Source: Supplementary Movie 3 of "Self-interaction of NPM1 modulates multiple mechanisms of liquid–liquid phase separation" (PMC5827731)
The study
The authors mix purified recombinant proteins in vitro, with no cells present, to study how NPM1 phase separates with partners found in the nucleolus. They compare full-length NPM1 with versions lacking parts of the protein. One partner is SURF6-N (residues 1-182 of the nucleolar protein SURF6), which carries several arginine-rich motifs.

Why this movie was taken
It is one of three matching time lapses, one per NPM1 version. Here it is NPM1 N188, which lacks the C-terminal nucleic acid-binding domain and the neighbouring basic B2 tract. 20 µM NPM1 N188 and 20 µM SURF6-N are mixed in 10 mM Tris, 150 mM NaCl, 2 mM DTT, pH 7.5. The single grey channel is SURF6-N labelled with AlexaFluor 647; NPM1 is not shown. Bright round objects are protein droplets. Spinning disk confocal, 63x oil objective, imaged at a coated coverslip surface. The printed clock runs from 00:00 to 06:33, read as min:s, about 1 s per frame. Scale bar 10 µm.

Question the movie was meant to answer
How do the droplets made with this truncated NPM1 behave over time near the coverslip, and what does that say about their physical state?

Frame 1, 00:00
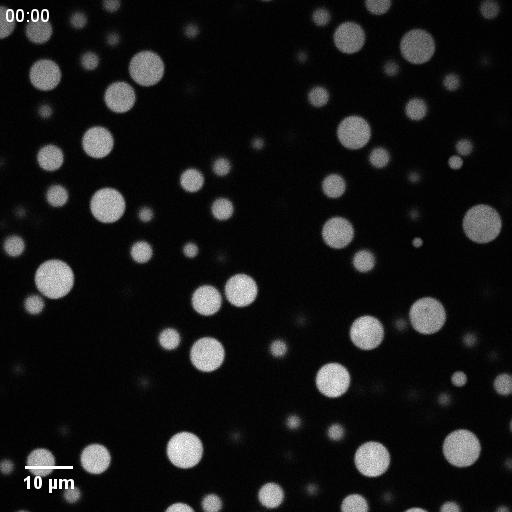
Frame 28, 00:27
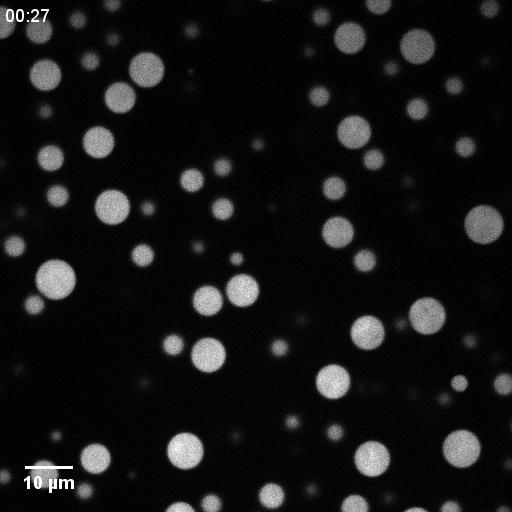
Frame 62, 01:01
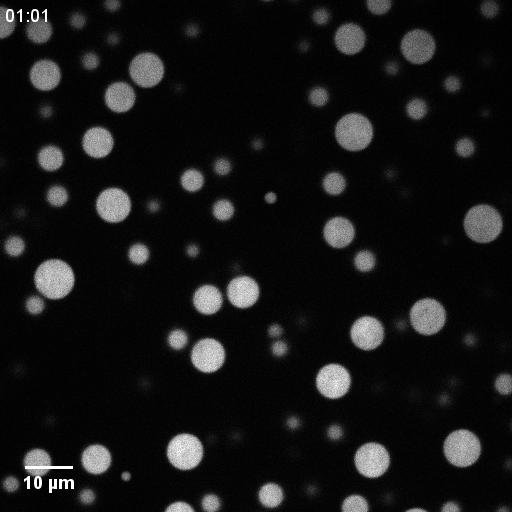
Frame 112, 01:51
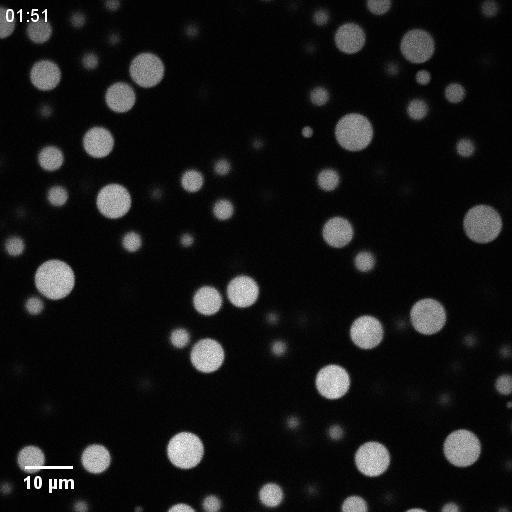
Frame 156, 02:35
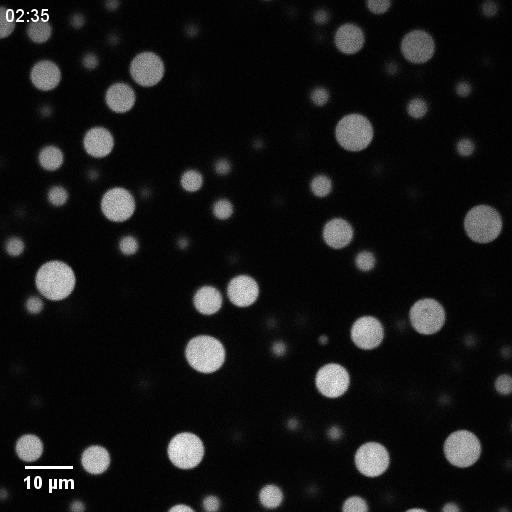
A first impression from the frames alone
A droplet held still for three minutes suddenly comes loose, moves toward its neighbour and fuses. In the sampled frames the lower droplet stays at one spot, to within about 0.1–0.2 µm, from 00:00 to 02:59. By 03:10 it has shifted almost 1 µm toward the upper droplet. It then rests, shifts again by 03:33, lines up with its neighbour and fuses at 03:48. The upper droplet stays nearly still throughout. The notes treat the surface hold as varying between droplets, but here one droplet appears to change state. If so, the hold is a breakable bond, and release from the surface, more than arrival from above, can set when neighbours fuse. Release by thermal motion, a small unseen fusion or a push from local flow are all possible causes (inference).

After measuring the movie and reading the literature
A held protein droplet abruptly comes loose
A liquid protein droplet that only jiggled in place near coated glass for three minutes came loose within about a second, then wandered at random, met the droplet next to it and merged; 3 of 42 held droplets in the movie came loose like this, for a cause that was not seen.

What broke the hold, and whether it was a contact with the glass, cannot be tested in this movie. What can be tested is whether the droplet changed state, and it did.

For 180 frames the lower droplet jiggled about 0.07-0.09 um per axis around one point, and its squared displacement stopped growing after a few seconds, as for something leashed. The jiggle is about seven times the simulated measurement error. From frame 181 (03:00) displacement grew steadily, at about 0.018 um2/s, matching similar-sized droplets mobile from the start. A likelihood test places the change at frame 180-181. The upper neighbour did not change, and none of 34 other held droplets moved with it, which removes stage drift and broad flow.

Two details of the first account need correcting. The droplet did not move, rest and move again, and its path toward the neighbour is not significantly directed.

The change recurs in this movie: 3 of 42 held droplets came loose, with change-point gains of 126-204 against at most 75 in 26 held controls. One droplet that began mobile became held. No released droplet was seen to be held again. Neither other movie gives a clean repeat: 0 of 44 in WT and 0 of 22 in N240, where about two and fewer than one would be expected, so no difference between proteins can be claimed.

Spontaneous loss of a weak attachment is the simplest account. No visitor was seen before any of the three releases, the focal brightness gain was not kept, and a neighbour that visibly absorbed a droplet stayed held. Against a tidy story, brightness rose in one released droplet, averaged no change in the second and fell in the third, so reading it as height is only inference, and a very small fusion remains possible. Nothing loosened beforehand.

The claim that release sets when neighbours fuse holds for this pair only: the other two releases led to no fusion seen, and two other fusions involved partners not held beforehand.

The source-paper text and figures examined, including Supplementary Fig. 6, contain no tracking or mention of release. That condensates on Pluronic-coated glass can be anchored, and that anchoring goes with less coalescence, is published in PMC11145189. What is left is the spontaneous switch of single droplets, an expected behaviour of weak adhesion. Its use is a caution: in this movie settled droplets are a mixture of held and mobile ones.

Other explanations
Unseen small fusion or landing from above. For: brightness rise in the release frame (#22). Against: no visitor in stretched views before any of the three releases, gain not kept, and a droplet that visibly gained about 16% area at frame 175 (#16) stayed held, shifting only about 0.2 um (one case). An arrival of a few percent of volume is not excluded. About 20%.

Local flow. Against: neighbour 8 um away and 34 other held droplets did not follow; no significant drift. About 5%.

Stage drift, focus jump, repeated frames. Against: checks. Below 1%.

Constant slow wandering misread from sparse frames. Against: flat MSD and sharp change point. Below 1%.

Attraction by the neighbour. For: net path toward it. Against: drift within 1.6 SEM, sideways and backward moves, 8 um spacing at release. About 5%.

Light damage to the attachment. Untestable: one illumination condition.

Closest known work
Nearest: PMC11145189 (opened). Condensates on Pluronic F127 glass move and rotate freely; sparse biotin-NeutrAvidin anchors arrest them; lower mobility goes with smaller droplets, attributed to reduced Brownian coalescence. Same: held versus mobile condensates on Pluronic, and a hold that limits coalescence. Left as new: one droplet switching on its own from held to mobile, with the moment, confinement and diffusion measured.

PMC12262706 (opened): tethering FUS condensates suppresses whole-droplet Brownian motion; no spontaneous release in the passages read.

PMC6265330 (opened): NPM1-SURF6 wetting on SigmaCote and Pluronic depends on composition; no tracking in the passages read.

PMC4786410 (opened): earlier NPM1 droplets; no hold or release in the passages read.

PMC13256346 (abstract only): theory of mobile membrane tethers.

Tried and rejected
Release rather than arrival sets fusion times: not supported. One of three releases led to fusion, and the mobile partners of two other fusions were not held beforehand (05:16, #21; about 00:36, SD 0.44 um). Not every fusion was assigned.

Repeated release and recapture of one droplet: claimed in my first draft, withdrawn; capture was seen only in droplets first tracked as mobile, or in freshly merged ones.

N240 as a repeat: withdrawn.

Apparent switches #33, #41, #68, WT #18 and #32, N240 #37: discarded, 11-29% area jumps, mostly touching outlines.

Jitter versus size, 41 held droplets: rho 0.21, p 0.19.

After fusion the merged droplet was caught 4.1 um from the upper droplet's site; one case. One N240 script crashed and was rerun.

